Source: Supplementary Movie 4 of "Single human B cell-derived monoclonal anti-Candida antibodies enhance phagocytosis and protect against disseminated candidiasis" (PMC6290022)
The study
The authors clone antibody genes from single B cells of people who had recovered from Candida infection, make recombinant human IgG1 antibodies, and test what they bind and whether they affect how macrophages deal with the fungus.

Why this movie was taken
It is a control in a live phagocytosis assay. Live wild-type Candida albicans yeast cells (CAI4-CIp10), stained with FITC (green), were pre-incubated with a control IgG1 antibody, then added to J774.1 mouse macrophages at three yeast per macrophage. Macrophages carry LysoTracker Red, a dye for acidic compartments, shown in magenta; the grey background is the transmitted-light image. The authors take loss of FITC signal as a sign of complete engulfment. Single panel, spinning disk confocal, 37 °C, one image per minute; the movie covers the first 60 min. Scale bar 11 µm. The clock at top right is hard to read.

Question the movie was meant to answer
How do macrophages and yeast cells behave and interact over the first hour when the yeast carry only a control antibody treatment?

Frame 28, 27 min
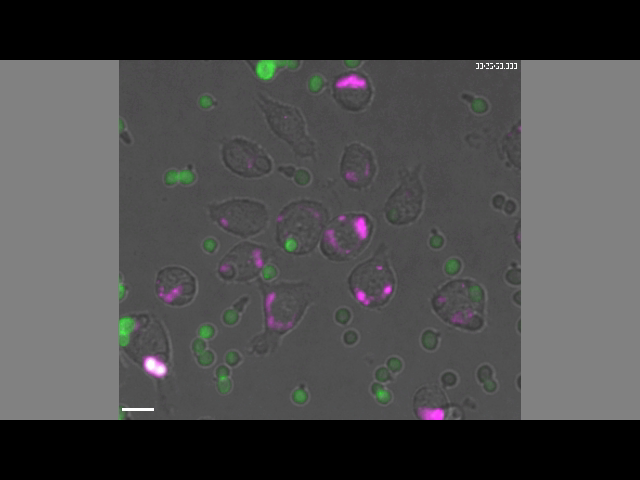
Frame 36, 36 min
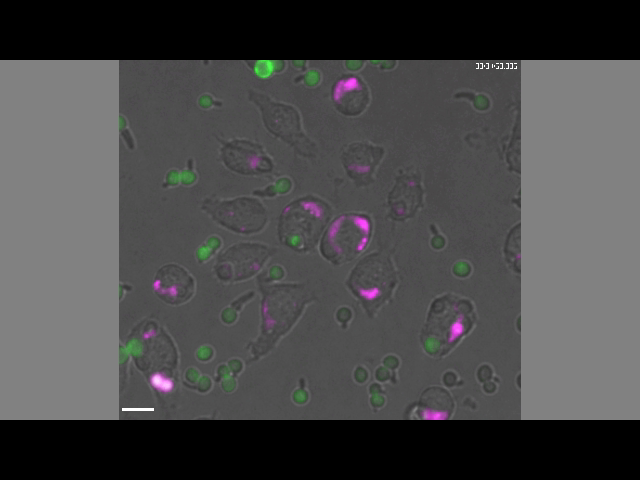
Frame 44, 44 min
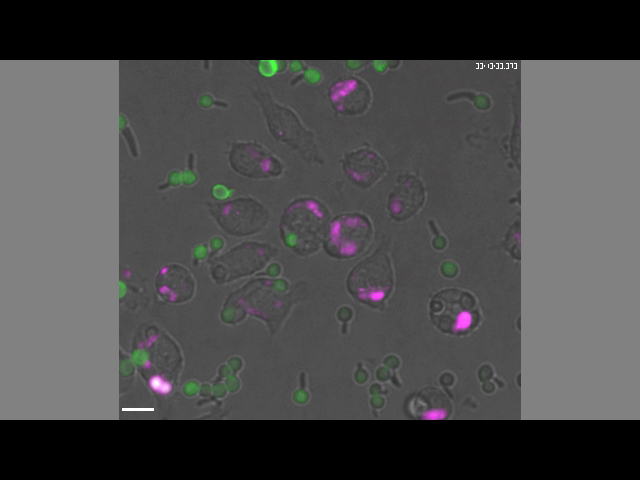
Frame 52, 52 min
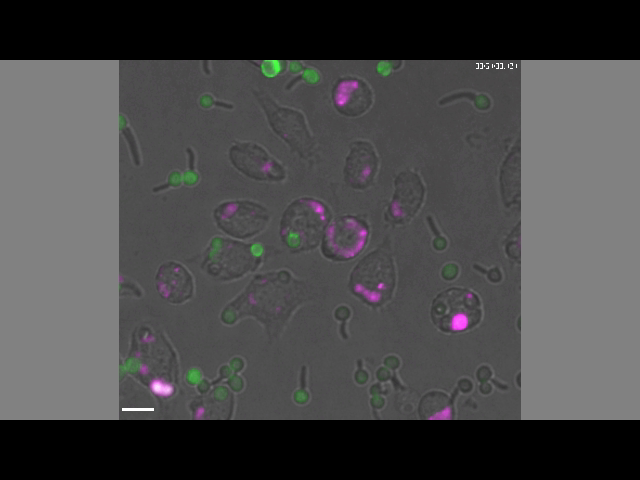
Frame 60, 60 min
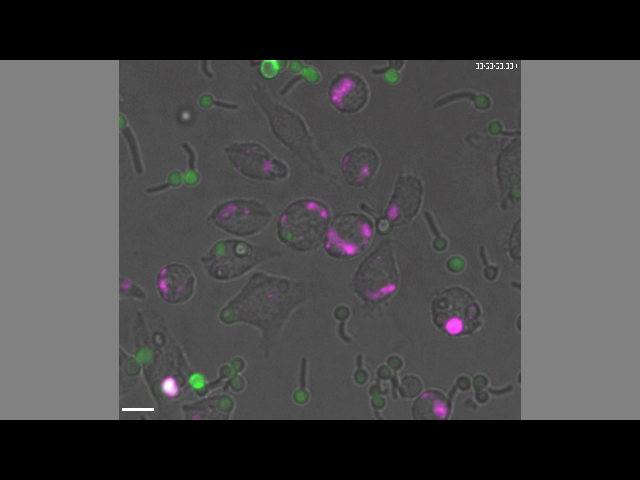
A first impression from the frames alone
Two feeding macrophages lose nearly all visible LysoTracker while their neighbours keep theirs. Seen: the lower macrophage has a strong curved LysoTracker band to about 26 min. It thins at 27-28 min, is weak by 36 min and is almost gone from 46 to 60 min. The macrophage left of centre loses its compact patch after about 23 min, briefly marks its phagosome around 31-33 min, and is nearly unlabelled from 41 min. The central pair and the cell above keep clear signal in the same frames, which argues against bleaching or a whole-field focus change. In the lower cell the decline starts before the nearby germ tube touches it (about 38 min). Inference: acidic compartments may be neutralised, secreted to supply membrane, permeabilised by the fungus, or diluted as the cells flatten. Earlier notes treated one step as focus, but the loss lasts at least 15 min. Flattening out of the focal plane remains the main alternative.

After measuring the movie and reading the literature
Acid-dye fading in macrophages is not feeding-specific
Two mouse macrophages near Candida yeast fade almost completely in a dye that marks acidic compartments, but 12 of the 13 macrophages followed also end dimmer, one with no visible yeast goes dark within about four minutes, and the cause of the fading cannot be settled from this movie.

The cause cannot be settled here: there are no z-stacks, no second lysosome marker, no raw intensities and no macrophage-only control, and my measurement of cell spreading failed.

What is seen. The lower macrophage's LysoTracker signal falls from 50k units to 0.4k and the left-of-centre cell's from 35k to zero. Of 13 cells followed, 12 end dimmer than they started, 7 fall below 10% for some ten-minute stretch, and 3 stay there: these two and an elongated cell in which no yeast is seen. Four of the seven recover in part. One cell brightens fourfold.

The contrast with the neighbours is therefore half right. After about frame 26 the centre pair and the top cell hold roughly steady or brighten while the two cells go on falling. Over the whole hour, however, the neighbours end at 29%, 34% and 65% of start, and the field as a whole drops 65% within 23 minutes. Both losses began before 27 min.

The word feeding does not fit the lower cell. No yeast is seen inside it until about frames 38-44, by which time about 84% of its signal has gone. A yeast lies near its edge earlier, so contact is not excluded. The left-of-centre cell swallows one yeast at about frame 16, after losing about 44%.

The first reader proposed that equal loss in a spread, yeast-free macrophage would refute the idea. One such cell is present; it is dark by about 4 min. Another stays near a tenth of its start for much of the first 40 minutes before taking up yeast.

Other movies give a mixed answer. Total signal falls in four of five opened and rises in the saline one. In Movie 1 two spread cells lose nearly everything, but both also eat yeast. The other four movies were not tracked cell by cell.

My best account, inferred and about even odds, is a dye fade of the preparation, with lysosomes moving through one thin plane and a display floor hiding the remainder. Against it stand the late divergence of the two cells, the four recoveries, the levelling of the field total after about frame 24, the saline movie's rise, and shape correlations that show nothing consistent. A focus slip is not supported: edges stay sharp.

The source paper, in the parts I read and in Fig. 8, scores uptake and migration, not dye intensity. The nearest opened work describes poor acidity in single Candida phagosomes or lysosomes inserted into them. Neither fits a cell that fades before uptake. A biological loss in the lower cell remains possible, but it rests on one cell.

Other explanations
1. Lysosome neutralisation or permeabilisation by Candida: about 0.12. For: left-of-centre holds a yeast from about frame 16 and ends at 0.01; Movie 1's two dark cells hold several yeast. Against: lower cell lost about 84% before any visible uptake; left-of-centre lost about 44% before uptake; EL darkens without visible yeast; FR (vacuolated) rises 4x and UL keeps a patch by its phagosome. Yeast load was not counted per cell, so no correlation is claimed.
2. Lysosomes spent as membrane for spreading or uptake (fusion, secretion): about 0.15. For: the lower cell extends processes and then engulfs two yeast as it fades; Movie 1's left spread cell fades as it takes in yeast; the late divergence from neighbours. Against: EL fades without visible uptake; Movie 1's right cell is dark at frame 2, before most of its uptake. Untested.
3. Flattening or lysosomes leaving the plane, without dye loss: about 0.15. For: dips and recoveries; sudden one-minute loss in Movie 1. Against: smooth decline of the top cell and of the field; no usable area measurement.
Remaining about 0.08: mixtures or causes not considered.

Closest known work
Nearest opened: PMC4324242 (LysoTracker passages): same dye and dose, same Candida parent strain, J774.1 cells in one figure; weak LysoTracker on phagosomes holding live C. albicans. Differs: per phagosome, not whole-cell loss before uptake. PMC6134096 (in part): hyphal growth over hours makes phagosomes leak and lose acidity; differs as phagosome-level. PMC7713255 (in part): lysosomes inserted into expanding Candida phagosomes; needs an internal growing fungus. PMC9589029 (in part): acidification timing for several fungi, 50 nM dye for one hour; whole-cell fade not in the passages returned. Listings only, not opened: PMC12921543 (loss of lysosomal content in nanofibre frustrated phagocytosis), PMC7254985 (LysoTracker photostability worrisome). Left as new: at most an unexplained late, cell-specific divergence in 2 cells of 1 movie.

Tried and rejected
First spread-area segmentation failed because frame borders filled the mask (its numbers are discarded). The corrected mask merged or clipped touching cells; its within-cell area/intensity correlations disagree (lower -0.51, left-of-centre +0.31) and are not relied on; that script also stopped with an error before the cross-cell test. Shape versus brightness across six movies was inconsistent and includes yeast clumps; the same run gives rising dim-object fractions in this movie (0.17 to 0.47) and Movie 1 (0.17 to 0.53), but not in Movie 5 (0.09 to 0.05) or Movie 3 (0.04 to 0.02); clumps of germinating yeast inflate the rise, so it is not used. Focus loss by edge sharpness: not found. Repeated frames: not found.

